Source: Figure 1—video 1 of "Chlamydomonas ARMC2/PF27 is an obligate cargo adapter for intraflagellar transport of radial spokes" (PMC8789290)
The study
The authors work with the green alga Chlamydomonas reinhardtii, a single cell that normally swims with two flagella. They ask what ARMC2, an armadillo repeat protein conserved in organisms with motile cilia, does in flagella, using mutants, strains with the gene put back, and live imaging of tagged proteins.

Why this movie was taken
It is part of the first description of the armc2 mutant, a library strain (LMJ.RY0402.155726) with an insertion in the 11th intron of the gene, and accompanies measurements of swimming velocity. Only mutant cells are shown, in a single panel; there is no wild-type or rescued strain for comparison. It is a phase-contrast time lapse with no fluorescent marker, taken with a 40×/0.65 objective. The caption gives 3 frames per second; the printed timer, in seconds, runs from 0.000 to 7.125 in the usable frames. Many frames in the file are repeats. No scale bar is given.

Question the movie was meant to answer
Do cells of the armc2 mutant move, and if so, how?

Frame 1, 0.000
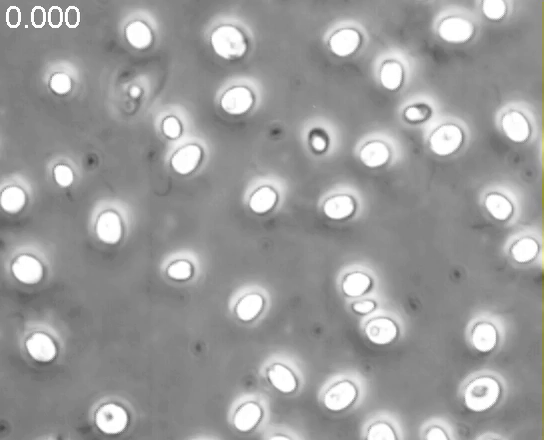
Each bright oval is a single *Chlamydomonas* cell, packed with chloroplast and strongly refractile in phase contrast. Normally two flagella about 10–12 µm long emerge from the anterior end and pull the cell forward with a breaststroke-like beat. Inside each flagellum, dynein motors slide the outer doublet microtubules of the 9+2 axoneme, while the radial spokes and central pair help coordinate them into bends. These parts are made in the cell body and must be delivered into the flagellum, many by intraflagellar transport. In other work, wild-type cells beat at roughly 50–60 Hz and swim around 100 µm/s or more, several body lengths between frames at 3 frames per second. The experiment asks what remains of this motility when *ARMC2* is disrupted.

About forty mutant cells lie mostly singly, with a few touching, and differ in size, as expected of a culture of mixed growth stages. Most look intact; a few have dark, partly empty interiors, and one pale remnant is probably a lysed cell. A faint curved thread below one touching pair may be a flagellum, but flagella are barely resolved here, so their number and length cannot be judged. The sharp cell outlines hint at little movement, but only later frames can show whether the cells swim, jiggle or drift.

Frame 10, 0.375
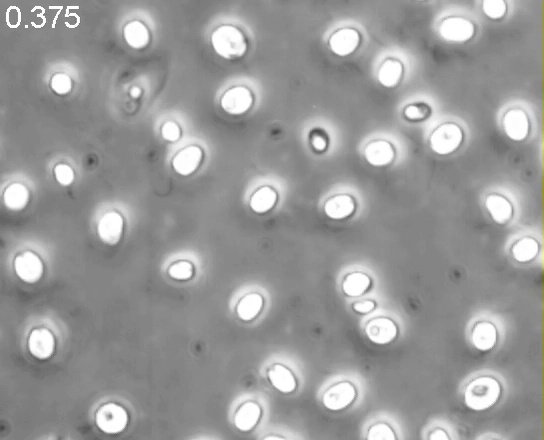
Some of the mutant cells are turning and shifting in place, so at least part of this population probably still has flagella that generate force. Over 0.375 s, two cells near the left edge swing their long axes by roughly 40–50°, and several others move a fraction of a body length in different directions. Specks in the medium and many neighbouring cells stay put, which argues against flow or stage drift. Thermal motion should turn a cell of about 10 µm only a degree or two in this time, so active beating is the likelier cause, although no beat is resolved. None of the cells I can follow crosses several body lengths as a wild-type swimmer would.

Turning with little advance would fit weak, uneven or poorly coordinated strokes, short flagella or flagella stuck to the glass; this frame cannot separate these. A short thread stays at one end of a small cell on the left, so it is probably an attached flagellum. The curved thread noted earlier stays still and could be immobile or detached.

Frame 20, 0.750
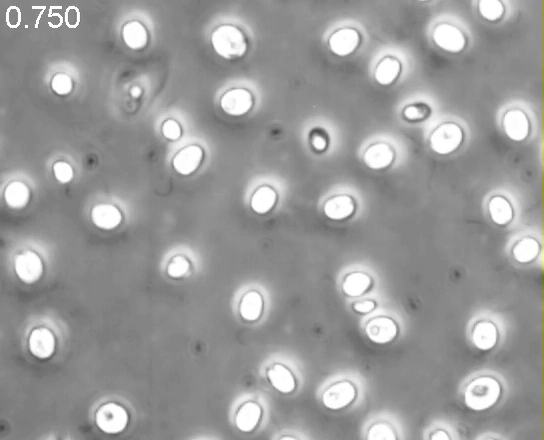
The motile mutant cells are still producing torque but little net propulsion. The clearest case, a cell left of center, has swung its long axis by roughly 70° while its body shifted only about a third of a length. Another near the upper edge turns by roughly 30°, and a smaller cell below the first turns by roughly 35°, with a faint lobe where its end lay earlier in the same exposure, so it was probably caught in mid-turn. If the bodies are about 10 µm long, the larger shifts amount to only about 10 µm/s.

Turns this large, in different directions beside still specks, strengthen the case for active flagella. Two unequal or poorly coordinated strokes, or a single working flagellum, would twist a cell without carrying it forward. The large turn argues against that cell being held firmly by both flagella, although it could pivot on one attachment.

The touching chain of three and the dark, partly empty cells barely move, so activity varies between cells. The curved thread also remains still, so it gives no evidence of beating.

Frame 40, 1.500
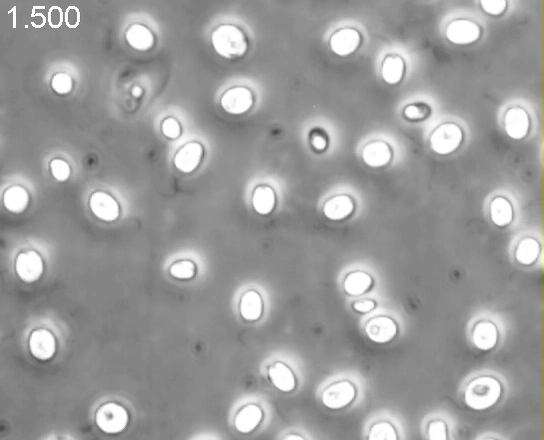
The mutant cells keep turning in place in fits and starts, and now there is better evidence that flagella drive it. The thread under the touching pair, which I had called still and possibly detached, changes from a hook to a faint line and then to a branched shape directly below the larger cell. It is probably one or both of that cell's flagella bending or being swung as the body turns slightly. A short curved thread also appears at one end of the cell left of center.

That cell makes most of its roughly 30° turn by 1.125 and then nearly pauses, while the small cell below it turns only afterward, swinging back by almost 40° to about the angle it had at the start. This staggered timing argues against a shared flow and suggests intermittent or uneven strokes. Even the larger shifts are under half a body length in 0.75 s, perhaps 5–6 µm/s assuming 10 µm bodies.

The motors therefore probably still work in some cells, but one frame every 0.375 s cannot show beat frequency or waveform. Partial adhesion to the glass could also limit travel.

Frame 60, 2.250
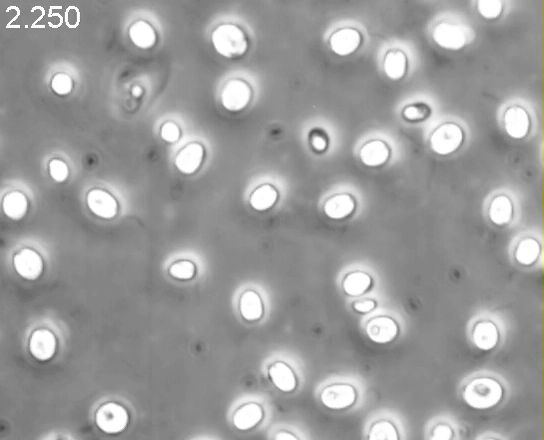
Beating in the mutant cells still comes in bursts, with different cells active at different moments. A cell near the center swings its long axis by roughly 40° by 1.875, then turns only about 10° further. The left-of-center cell and the small one below it, which turned earlier, now hardly move. The large cell near the upper right edge waits until after 1.875, then shifts by about a third of a body length. At 2.250 it shows a bright oval with a dimmer lobe at one side, so it was probably still swinging while the frame was exposed.

Two more cells look rounder with clear outlines, as if tipping toward end-on, so some torque probably acts out of the image plane. That would hide some displacement, but still no cell travels steadily. The thread beside the left-of-center cell straightens, while the one below the touching pair fades, probably as flagella bend or leave focus.

In other work, loss of the radial spokes or of the central pair leaves flagella paralyzed (PMC7005269), whereas loss of outer dynein arms roughly halves swimming speed (PMC5349678). Stop-and-start turning fits impaired beat control, but does not identify the missing part.

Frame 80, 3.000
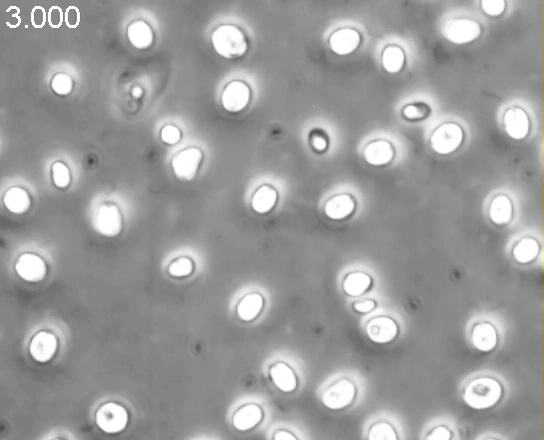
The mutant cells can restart after a pause, so the stillness of the left-of-center cell was not permanent loss of force. At 2.625 its outline is broad at the earlier position and runs into a dimmer tail where the body lies next, and by 3.000 the cell has partly sharpened with its long axis near upright. An end-on cell should look smaller and rounder, so this larger, angular outline probably records a fast swing during the exposure; the stiff cell wall makes real deformation unlikely. The thread at its lower end disappears, and a faint one is now visible beyond the opposite-facing, notched end. If it is the same flagellum, the flagellar end has swung by more than 90°.

The larger cell of the touching pair turns slightly by 2.625, with a hooked thread again visible below it, then is itself caught mid-turn at 3.000 as the thread fades. The cell near the center makes its turn early, whereas one near the lower edge turns mainly after 2.625.

Such a swing makes firm adhesion by both flagella less likely for this cell, though tethering at one point remains possible. Even the left-of-center cell shifts only about half a body length, roughly 7 µm/s for a 10 µm body, so torque still yields little travel.

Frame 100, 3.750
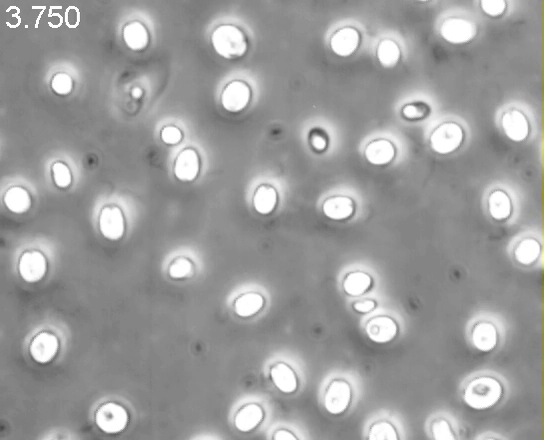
The mutant cells are still turning torque into reorientation, in both directions at once. The left-edge cell swings its long axis by roughly 60° by 3.375 and turns a little more afterward, while a cell near the lower edge keeps turning, by about 35°. Two cells near the center rotate in opposite senses over the same interval. Local drive from each cell's own flagella explains this better than flow, especially as the dark cells and specks stay put. The mixed directions do not show whether one flagellum dominates, because a cell's apparent turning direction depends on which side faces us.

The left-of-center cell and the larger cell of the touching pair regain crisp oval outlines at new angles by 3.375, as expected if their odd shapes came from fast turns and not from damage; both then nearly pause. The left-of-center cell keeps its faint thread beyond the notched end, so that end probably carries a flagellum. The cell that shifts most, near the upper edge, moves about 0.3 of its length, mostly after 3.375. That is only about 4 µm/s for a 10 µm body, so their strokes probably remain too weak or uncoordinated for swimming, or tethering limits them.

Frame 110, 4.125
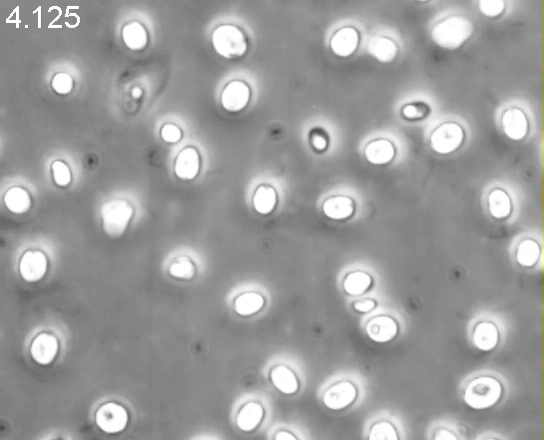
A few mutant cells are in an active burst while most rest, and one repeats an earlier burst. The left-of-center cell, crisp and nearly still at 3.750, now has an outline broad at one end with a dimmer tail lying over its former position. It has probably swung again during the exposure, about 1.5 s after its first fast turn, so a large reorientation can take well under 0.4 s. The midpoint of the smeared outline shifts by up to about a third of a length, as if the cell mostly pivots, which fits either a one-point tether or strokes that give torque with little thrust.

A cell near the lower edge swings its long axis by roughly 40°. Two cells near the upper edge are also smeared; the smaller one is dragged out toward its neighbor, a shift of about a third of a length, or 8–9 µm/s for a 10 µm body.

At this size viscosity stops a cell almost instantly, so each turn probably reflects strokes made during the interval. A still cell need not have stopped beating, since back-and-forth strokes can cancel between frames.

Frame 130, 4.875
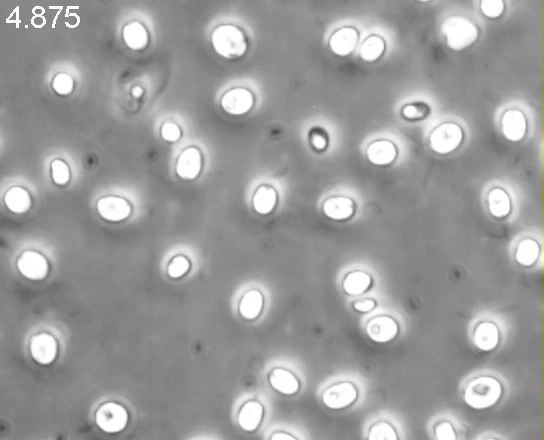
The mutant cells' strokes are still spinning them and carry them hardly anywhere. The left-of-center cell is crisp again by 4.500, its long axis now lying across the tail of its smeared outline, then stays almost still. A short thread lies off one end, so its flagellum has probably swung round with the body. This second quick turn and recovery shows that its odd outlines reflect movement, not lasting damage. The small cell below it also regains a crisp rim.

A cell just below center swings by roughly 45° before 4.500 with its midpoint moving only about a tenth of a length, then nearly pauses. That is nearly pure rotation, as expected if flagellar forces are unbalanced or the body pivots about a tether. A larger cell nearer the top waits until after 4.500 to turn, by roughly 40°.

Near the upper right, a large cell shifts one way and then back; at 4.500 it shows a bright oval with a dimmer one overlapping its side, so it is probably rocking between two positions. Such reversals cancel progress. The largest sustained shift brings one upper cell beside its neighbor, about a third of a body length by 4.500, then it slows sharply.

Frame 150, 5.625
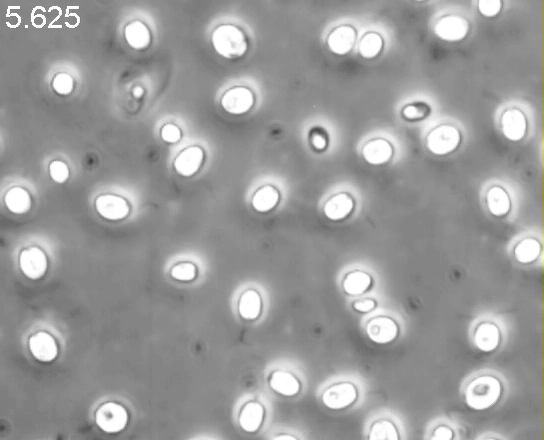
The mutant cells keep turning torque into rotation with little travel, and a resting cell may show a paused flagellum. The small cell toward the left has a rounded triangular outline at 5.250 that covers both its earlier and its next position, as if caught mid-turn, then is crisp by 5.625 with its long axis about 45° from where it started. Its midpoint shifts only about a third of its length.

Two cells near the left edge and one near the center turn by roughly 20–45° before 5.250 and then turn much less. The larger cell of the touching pair waits until afterward, and a faint thread reappears below it. The large upper-right cell, smeared while rocking, comes to rest crisp, so its odd outlines were also due to movement.

The left-of-center cell, which turned twice so quickly, is now nearly still, and a curved thread beside it keeps much the same shape from 5.250 to 5.625. It is probably that cell's flagellum, not beating strongly, since rapid beating would tend to blur or reposition it. Another thread appears below a lower-center cell. Such threads fit flagella that are present but intermittently active, though their length and number remain unclear.

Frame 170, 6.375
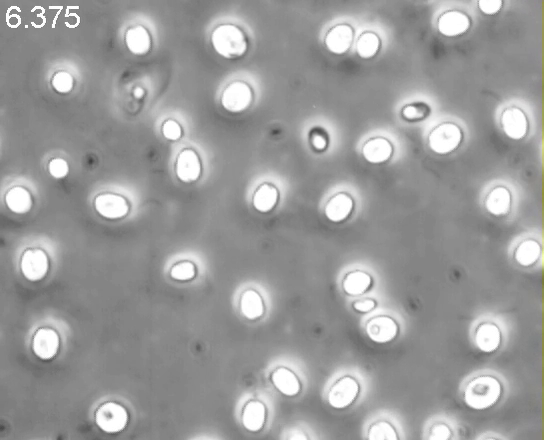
The mutant cells' flagella still turn and sometimes tip the bodies without carrying them away. The larger cell of the touching pair has a smeared, enlarged outline at 6.000, caught mid-turn, and is crisp by 6.375 with its long axis swung by roughly 40°. A cell near the lower edge does much the same through a smaller angle, while its neighbor turns mostly before 6.000. An upper cell waits until after 6.000 to round up, probably tipping toward end-on. The larger shifts are only about a fifth of a body length, or 2–3 µm/s for 10 µm bodies.

The thread beside the nearly still left-of-center cell fades at 6.000 and faintly returns, so this flagellum may still bend or shift focus; my earlier reading of it as paused is now less secure. A short thread also appears at a small left-hand cell as its outline shrinks to a crisp circle, the look of a true end-on tip. The lower-center cell keeps its thread until 6.000, then loses it from view while turning slightly. Such links support attached flagella, but tethering remains possible.

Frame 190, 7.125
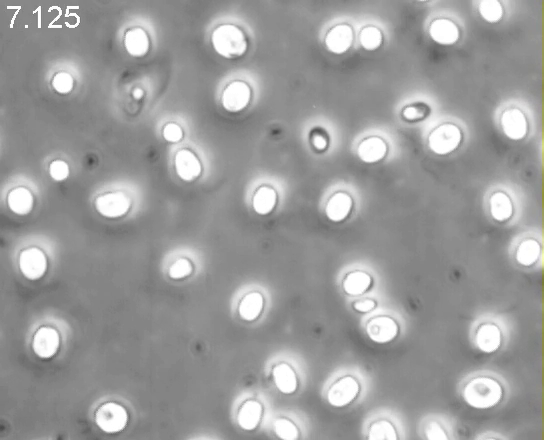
The mutant cells finish as they began, moving but not swimming, and a cell long at rest can produce another burst. The left-of-center cell, nearly still since 4.875, stays crisp until 6.750, then has a smeared outline at 7.125 and its thread fades, as if it has begun a third turn. That supports an attached flagellum that can become active again after about 2 s, though no beat was seen.

A cell below center swings by roughly 40° before 6.750, then pauses. The larger cell of the touching pair turns by about 25° in all, spread over both steps, and a lower cell turns mainly afterward. A cell half hidden beyond the lower border pushes further into view, and the upper cell that drifted to its neighbor rounds up at 7.125, probably tipping. An upper-right cell is smeared at 6.750 and crisp again at 7.125, displaced about 0.4 body length, or 5–6 µm/s for a 10 µm body, while the dark cells stay put.

Over seven seconds no cell I could follow swam steadily, so force generation probably survives while productive strokes are lost. Missing radial spokes could explain this, but so could other axonemal defects, short flagella or tethering; without controls or resolved beating, this movie cannot choose.

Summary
*Chlamydomonas* normally swims because dynein motors slide doublet microtubules in two flagella while radial spokes and central pair help shape the bends. In this *armc2* culture, many cells still turn, rock and occasionally tip, but none I followed swims steadily.

The activity is intermittent and local. The left-of-center cell turns by 1.500, swings quickly near 2.625, swings again near 4.125, rests for about 2 s from 4.875, and starts to move once more at 7.125. During its fast turns the outline covers two positions at once, so a swing of this size probably takes less than 0.4 s. Other cells rotate in different directions while dark cells and specks stay put. Occasional threads at moving cells are probably flagella.

A typical cell ends only about 0.1–0.2 body length from where it began. An upper cell moves farthest, roughly 1.5 body lengths between 0.000 and 7.125, or about 2 µm/s if bodies are 10 µm long. Wild-type cells in other work swim at about 120 µm/s (PMC5349678). The mutant cells therefore probably keep some motor force, but their strokes give torque with little thrust, or adhesion to the glass limits travel.

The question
Mutant cells do move, mainly by turning and rocking in place, with some tipping, in bursts; some barely move at all. The movie answers this clearly for displacement. The 0.000, 1.500, 3.750 and 4.875 frames show the left-of-center cell reorienting with little net travel, and 7.125 shows nearly every cell close to its starting place.

The movie answers "how" only partly. Still neighbors argue against flow, and the turns are too large for thermal motion, but sampling every 0.375 s cannot show beat frequency or waveform. Without wild-type or rescued cells, it cannot show that losing ARMC2 causes this behavior. Radial spoke loss is one possible explanation among several. Short flagella are another: in mice, losing Armc2 shortens airway cilia and disturbs their beating (PMC13246696).

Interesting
1. The left-of-center cell moves away, returns and moves away again (0.000, 1.500, 3.750, 4.875). Through the first swing and return, a point near its thread-bearing end moves much less than its center, as if the body were swung about its flagellar end. A one-point tether there or self-cancelling strokes could explain this; I am confident of the reversal, less so of the pivot, since the threads are faint. High-speed imaging at the flagella, on non-stick and ordinary glass, could separate them.

2. The upper cell drifts until it lies beside its neighbor. Its average speed is near that of gliding driven by intraflagellar transport, about 0.9 µm/s with two flagella and 1.5 µm/s with one in other work (PMC3679542). However, it covers about half of its travel between 3.375 and 4.500, with single steps of 8–9 µm/s near 4.125, several times faster than gliding. Weak beating fits these hops better; confidence is moderate. Imaging adhered flagella with tagged IFT, or inhibiting the retrograde motor, would test this.

3. The dark cells, the chain of three and a large mottled upper cell barely change throughout. The dark cells are probably dying; large cells may have resorbed their flagella before division, a guess. I am sure of the stillness. A viability stain, a flagellar tubulin label and synchronized cultures, alongside wild type, would test whether this depends on cell state or genotype.

